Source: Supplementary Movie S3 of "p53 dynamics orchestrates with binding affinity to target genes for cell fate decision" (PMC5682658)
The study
The authors treat human MCF7 breast cancer cells with different doses and durations of doxorubicin, a DNA-damaging drug, and follow the level of the tumour suppressor p53 in single living cells to ask how it relates to what the cells do.

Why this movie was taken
It is the example of the short, high-dose treatment; companion movies show lower, prolonged doses. Clonal MCF7 cells express p53 fused to the fluorescent protein Venus, measured by the authors in the nucleus. Here they received 10 µM doxorubicin for 8 h and were then cultured after the drug was removed. Single grey-scale fluorescence panel; brighter means more p53-Venus. Confocal time-lapse, 20x objective, 488-nm laser, one image every 30 min, 56 frames, stated duration 28 h. No clock, scale bar or label is printed, and it is not stated exactly when the first frame falls relative to drug addition. The plain strip at the left edge is not explained.

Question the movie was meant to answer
How do the p53-Venus signal and the cell's appearance behave over time during and after a brief high dose of doxorubicin?

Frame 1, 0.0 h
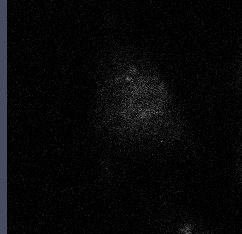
An MCF7 breast cancer cell keeps its wild-type p53 scarce while unstressed: it makes the protein continuously, but the ubiquitin ligase MDM2, itself a p53 target gene, marks it for destruction within tens of minutes. Doxorubicin traps topoisomerase II on DNA and leaves double-strand breaks. In other work, ATM and related kinases then modify p53 and MDM2, so p53 escapes degradation, builds up in the nucleus and switches on genes for arrest, repair or death; p53 can rise in repeated pulses or as one sustained climb, depending on the damage. The Venus tag reports this accumulation, and the experiment asks which course follows 8 h at 10 µM, and whether the cell survives it.

At this point the cell gives a faint but definite signal, spread over the cell body with no nucleus standing out, so p53 has not yet visibly accumulated there; part of this haze could be autofluorescence. Dimness alone does not explain the missing nucleus, since in the authors' lowest-dose companion movie an oval nucleus is outlined at a similarly faint level; here the optical section may miss its centre, or the label may be truly diffuse. A few slightly brighter specks near one side are probably cytoplasmic, perhaps lysosomes, but their identity is unclear. A neighbour at the field's edge is also dim. This fits a basal state or the earliest hours of drug exposure, which the unknown start time cannot separate.

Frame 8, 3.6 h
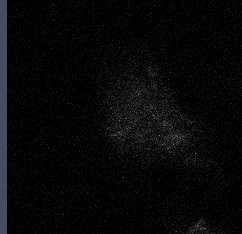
The cell has still not visibly stabilised p53 after 3.6 h. Its p53-Venus becomes more dilute, with brightness within the body falling by about a third by 3.1 h, but the body spreads as this happens and the summed signal stays about the same, so the cell is probably flattening rather than losing protein. No nucleus stands out. In other work, p53 usually rises within a few hours of double-strand breaks. The lack of a rise here could mean that drug exposure has only just begun, that MDM2 still keeps pace with synthesis, or that the increase is too small to detect in this dim reporter.

The cell is nevertheless alive and remodelling. Its body shifts and stretches into a tapering extension on the side facing the neighbour at the field's edge, which suggests working adhesions and actin-driven spreading, with no rounding or blebbing. From about 2 h, a brighter patch persists near the base of this extension. It is probably cytoplasmic, perhaps autofluorescent vesicles crowded beside the nucleus, rather than nuclear p53, since it fills only a small part of the cell.

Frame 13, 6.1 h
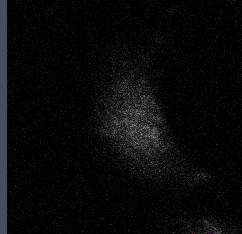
The cell begins to accumulate p53-Venus. Its signal stays low until about 5.1 h, edges up by 5.6 h and is clearly higher at 6.1 h, when the summed signal is about 60% above that an hour earlier, mainly across the broad central part of the body where the nucleus probably lies. The likely cause is damage signalling that slows MDM2-driven degradation, so continuous synthesis begins to outpace loss. No sharp nuclear edge has appeared. The body narrows beside the extension over the same period without shrinking in overall area, so sideways crowding does not explain the rise, but a thicker or better-focused body could add to it without new p53. Doxorubicin, which is itself fluorescent and binds DNA, could add some signal too.

The cell remains attached and elongates toward its neighbour, with a faint extension ending in a small brighter tip. The patch at the extension's base varies and no longer stands apart at 6.1 h. Nothing here suggests that the cell is dying.

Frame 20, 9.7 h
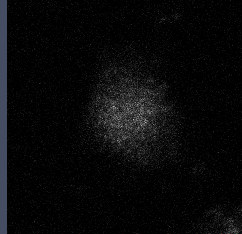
The cell keeps the higher p53-Venus level it reached by about 6 h and, after a brief dip, begins to add to it. The signal sags to about 7.1 h, then climbs by roughly a third to 9.7 h, ending modestly above its 6.1 h level and nearly twice where it started. It stays gathered in the broad centre of the body, still without a clear nuclear border. A slow climb like this would fit synthesis that continues to outpace MDM2-driven destruction, with damage signalling only partly protecting p53. The dip coincides with a change of shape, and cell thickening or DNA-bound doxorubicin could still contribute to the rise.

The cell also withdraws the extension that reached toward its neighbour: it is largely gone by 6.6 h, and the body then becomes broader and more compact. Such fast retraction probably reflects lost adhesion at the tip and actomyosin contraction. The cell has not become a tight sphere, blebbed or fragmented, so this looks like a change of shape rather than mitosis or death. The neighbour shifts along the field's edge, its brighter patches too incompletely seen to interpret.

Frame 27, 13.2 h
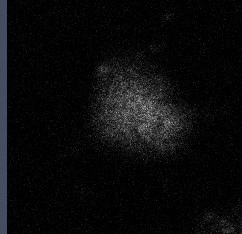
The cell goes on accumulating p53-Venus instead of clearing it. From 9.7 to 13.2 h the summed signal climbs by about another third, to roughly two and a half times its starting level, while the body does not shrink, so the gain is not simple crowding. The rise that began near 6 h has now lasted about 7 h. In other work, p53 pulses after double-strand breaks recur about every 5.5 h on average (PMC11965341), so a full pulse should have begun to decline by now. A sustained climb fits better, probably because breaks persist and keep damage kinases active, though a thicker cell could also brighten. If imaging began at drug addition, the drug is already gone and the response outlasts it, but that timing is unknown.

The cell is compact at 10.2–10.7 h, then from about 11.2 h spreads a broad lobe on one side, which by 13.2 h is as bright as the centre. Cytoplasm or a shifting nucleus could fill it; no nuclear border resolves this. Such respreading implies working actin and adhesions, with no blebbing or fragmentation.

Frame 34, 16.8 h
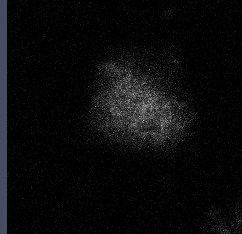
The cell now holds its p53-Venus level: between 13.2 and 16.8 h the signal flickers by about a tenth with no trend, so the earlier climb has paused. The level has stayed raised for over 10 h since the first rise, longer than the usual pulse-and-recovery cycle reported in MCF7 cells, which strengthens the case against a pulse. Unstressed p53 lasts only tens of minutes, so if this signal is mostly p53, a steady level means that synthesis and destruction are balanced for now at a higher set point, probably maintained by unrepaired breaks. A stable background from autofluorescence or retained doxorubicin could also look flat. The signal still fills most of the body without a nuclear border, so strong nuclear accumulation is not shown.

The cell has also become quieter. It keeps the broad lobe it spread earlier and changes only subtly in outline, while faint streaks at its margin come and go, perhaps thin protrusions. It remains attached, with no rounding, blebbing or fragmentation, so there is no visible sign of division or death.

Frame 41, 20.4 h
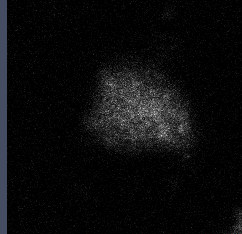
The cell resumes a slow rise in p53-Venus. From 16.8 h its summed signal climbs by about a quarter to a high at 19.3 h, about three times the starting level, and stays some 15% up at 20.4 h. Apart from short pauses and dips, the level has therefore been rising for about 14 h, longer than two of the pulse periods reported in other work. That course recalls the monotonic p53 climb, usually followed by death, seen in U-2 OS cells after high-dose etoposide (PMC3702437), though gentler, and the movie does not prove that p53 is the whole source.

The cell fills out its body on one flank by about 18–19 h, becoming broader and blockier without dimming. Small brighter patches recur on the side facing the neighbour, most distinct from 19.3 h. They are probably cytoplasmic vesicles, perhaps lysosomes holding autofluorescent material or doxorubicin, rather than nuclear p53. A short process toward the neighbour at 19.3 h does not last. The neighbour withdraws its broad dim margin between 19.9 and 20.4 h, leaving only a small, brighter piece at the field's edge; it may be starting to contract, or simply moving away. The central cell stays spread, without blebbing or fragmentation, so it shows no sign of dying.

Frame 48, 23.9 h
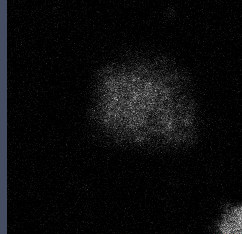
The cell's long rise in p53-Venus has ended, and its signal now slips back. From 20.4 to 23.9 h the summed signal falls by about an eighth and the brightness within the body by nearly a fifth, the first sustained decline since the rise began, though it stays about two and a half times the starting level. The body broadens slightly, so part of the dimming is probably the same protein in a flatter cell; some loss of p53 is also possible. By 23.9 h the signal fills a broad zone on the side away from the small vesicle-like patches, possibly the nucleus, though no border confirms this. The cell stays spread, without blebs or fragments.

The neighbour behaves differently. Having just pulled in its dim margin, it brightens about three- to fourfold between 19.9 and 20.9 h and is already brighter than the central cell, then keeps brightening while its visible part takes on a smooth, convex edge by 22.4–23.9 h. So abrupt a change fits contraction, which thickens the cell and concentrates its label, and could precede mitosis or death. It may also be stabilising more p53, as cells given the same dose often respond unequally in other work. With most of that cell out of view, and no blebbing seen, these cannot be separated.

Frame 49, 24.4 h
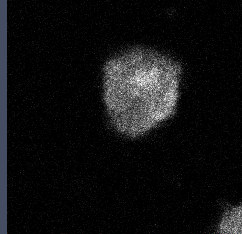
The cell abruptly contracts, ending its long spread period. Within one 30-minute interval it pulls in its spread margins, most strongly on the flank facing the neighbour, and becomes a compact, slightly angular body with a much clearer outline. Its brightness about doubles while its area shrinks by only a fifth to a quarter, so the signal summed over the section rises about 1.8-fold. p53-Venus had climbed slowly for many hours and was slipping back just before this, so so sudden a jump is probably mostly geometric: a contracted cell is thicker and packs more fluorescent material into the confocal slice. Some extra p53 stabilisation, or greater autofluorescence in a dying cell, could add to it. The signal fills the whole body, with a brighter zone in the interior and another along the retracted edge, so nuclear accumulation is still not shown.

Such contraction fits early apoptosis. In mouse fibroblasts, caspase-cleaved ROCK1 drives this shrinkage (PMC8087448); MCF7 cells lack caspase-3 (PMC2376174), so if ROCK1 acts here, another protease or signal probably switches it on. Mitotic rounding or simple detachment remain possible, since no blebs or fragments are visible. The neighbour, bright for about 3.5 h already, may have contracted similarly.

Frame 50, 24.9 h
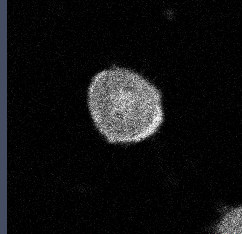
The cell keeps contracting, but more slowly than in the previous step: over 30 minutes it loses perhaps another fifth of its area and exchanges its angular, soft-edged outline for a smoother, rounder, sharply bounded one. It also shifts sideways by a fraction of its width, as expected if its adhesions are failing while cortical actomyosin tension rounds it up. p53-Venus brightens a little, again in step with compaction, so new stabilisation need not be involved.

The brightest signal now forms a thin crescent along the flank facing the neighbour, probably cytoplasm compressed against the cortex, perhaps with the earlier vesicles. The interior is more even, with no distinct bright nucleus, so the signal at this stage cannot be read as nuclear p53.

Progressive shrinkage favours early apoptosis, but mitotic rounding is not excluded, although damaged cells usually arrest before mitosis in other work. Blebs and fragments are still absent. The neighbour stays bright and rounded, little changed.

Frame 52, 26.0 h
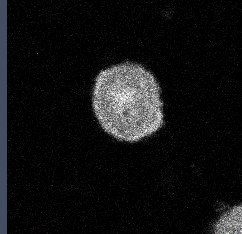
The cell stops shrinking and holds its contracted state. Its area changes little from 24.9 to 26.0 h, while the outline becomes a more upright oval, with one blunt corner remaining on the flank facing the neighbour. The bright crescent there fades by 25.5 h and is largely evened out by 26.0 h, probably as compressed cytoplasm redistributes beneath a relaxing cortex, so it was not a lasting structure.

p53-Venus shows no clear overall gain now that compaction has paused, which supports a mainly geometric origin for the earlier jump. A diffuse brighter zone persists off-centre in both later frames; it could be nucleus, or simply the thickest part of the cell, and no border settles this. The retained signal suggests that the plasma membrane has not ruptured.

The cell has now stayed contracted for over 1.5 h without a cleavage furrow, blebs or fragments. Stalled early apoptosis, mitotic arrest and detachment all remain possible. The neighbour is essentially unchanged.

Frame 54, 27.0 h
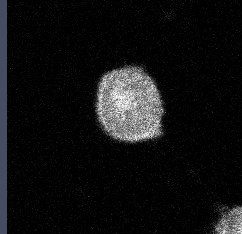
The cell stays contracted and tightens only slightly between 26.0 and 27.0 h, losing at most a tenth of its area. Most of the shrinkage therefore came in the first hour after 24 h, and what follows is slow settling under cortical tension. The body brightens by a little under a tenth in step with this, while its summed p53-Venus signal does not change, so the label is being concentrated rather than added to.

The blunt corner on the flank facing the neighbour narrows to a small point by 27.0 h. This is probably a last adhesion site resisting as the cortex beside it draws inward, though a small early protrusion cannot be ruled out. The off-centre brighter zone stays in place through all three frames, so it is a stable feature of the contracted cell. It could be a compacted nucleus or crowded cytoplasm, but it fades gradually into its surroundings and does not establish nuclear p53.

Contraction lasting over 2.5 h without a furrow makes ordinary mitosis less likely, but mitotic arrest and stalled apoptosis remain open. No clear blebs or fragments appear, and the neighbour stays rounded.

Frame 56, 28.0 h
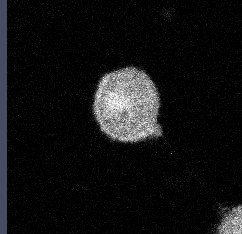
The contracted cell draws away from a small part of its margin that stays in place. Between 27.0 and 27.5 h the cortex pinches in beside the pointed corner, turning it into a short, dimmer knob that persists at 28.0 h. Its tip hardly moves while the body shifts slightly away, which favours a thin remnant held by a last adhesion. A single apoptotic bleb is still possible, since blebs can form and retract between 30-minute frames.

p53-Venus stays high without a clear further rise, and body area barely changes. The off-centre brighter zone remains inside the body, so it belongs to the cell interior, but still has no nuclear border.

Over the whole movie, this cell shows a rise that begins near 6 h, builds with pauses to about three times the starting signal at 19.3 h and eases back slightly without recovering, then abrupt contraction and brightening at 24.4 h. That course fits delayed death after lasting damage, with p53 a plausible but untested driver. The movie ends without division, fragmentation or signal loss, so death is probable rather than shown. The neighbour remains rounded.

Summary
An unstressed MCF7 cell makes p53 continuously, but MDM2 soon has it destroyed. In other work, doxorubicin-induced DNA breaks activate kinases that block this destruction, so p53 accumulates and drives arrest, repair or death. Here the cell starts with faint, diffuse p53-Venus and stays dim until about 5 h. The signal rises about 60% by 6.1 h, then keeps climbing with pauses (a dip near 7 h, a standstill from about 12 to 17 h) to roughly three times its starting level at 19.3 h. It slips back by about a fifth by 23.9 h, with no clear pulse or return to baseline. Meanwhile the cell remains attached, retracting one extension by 6.6 h and respreading a lobe from about 11.2 h. A neighbour pulls in its margin and turns bright at 20.4–21.4 h. By 24.4 h, within one 30-minute interval, the central cell contracts and its brightness about doubles. It rounds further by 24.9 h, then stays compact and bright to 28.0 h, leaving a small knob at its margin. The sequence suggests lasting damage followed by delayed collapse, probably early death, but neither division nor fragmentation is seen.

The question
The movie answers this partly. For this cell, the p53-Venus signal rises from near 6 h, builds slowly to a threefold high at 19.3 h, eases without recovery (23.9 h), then jumps as the cell contracts (24.4–24.9 h) and stays high to 28.0 h. The slow climb resembles the monotonic p53 increase that precedes death in U-2 OS cells after high-dose etoposide (PMC3702437) more than pulses of about 5.5 h (PMC11965341). The cell's appearance changes from spread and remodelling to compact and rounded. What remains unclear is how much of either rise is new p53. The body did not shrink during the climb, so crowding does not explain it, but thickness and autofluorescence could contribute. Doxorubicin could too, although in drug-sensitive cells it concentrates in the nucleus (PMC1968747), and no nuclear border appears here. The unknown start time prevents separating the drug period from recovery. One complete cell, without a death marker or an untreated control, cannot link p53 level to fate.

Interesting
1. The contracted cell stays unfragmented for over 3.5 h. A 0.1 µM companion cell also contracts abruptly, near 80 h, and remains one compact body for over 7 h, so this form is not peculiar to the high dose. MCF7 cells lack caspase-3 and formed no apoptotic bodies after staurosporine, where caspase-6 but no caspase-3/7-like activity was detected (PMC2376174). Another caspase or non-apoptotic contraction could act here. Confidence in persistence is high, in mechanism low. Restore caspase-3, inhibit caspases or ROCK, and image annexin V, a membrane-impermeant dye and chromatin.

2. At contraction, brightness doubles while area falls by only a fifth to a quarter, so the signal summed over the section rises about 1.8-fold. In the companion cell, brightness nearly triples as area falls to about a third, and its summed signal barely changes. Thickening into the optical section or new p53 could supply the excess here. Confidence in the difference is moderate, with one cell each. Take z-stacks with a constitutive fluorescent protein and nuclear marker, and block translation just before contraction.

3. The neighbour becomes bright about 3–4 h before the central cell contracts. They could share a damage-set delay, or one could influence the other; chance is equally possible. Confidence in coordination is low. Compare contraction times in many neighbouring and isolated cells.

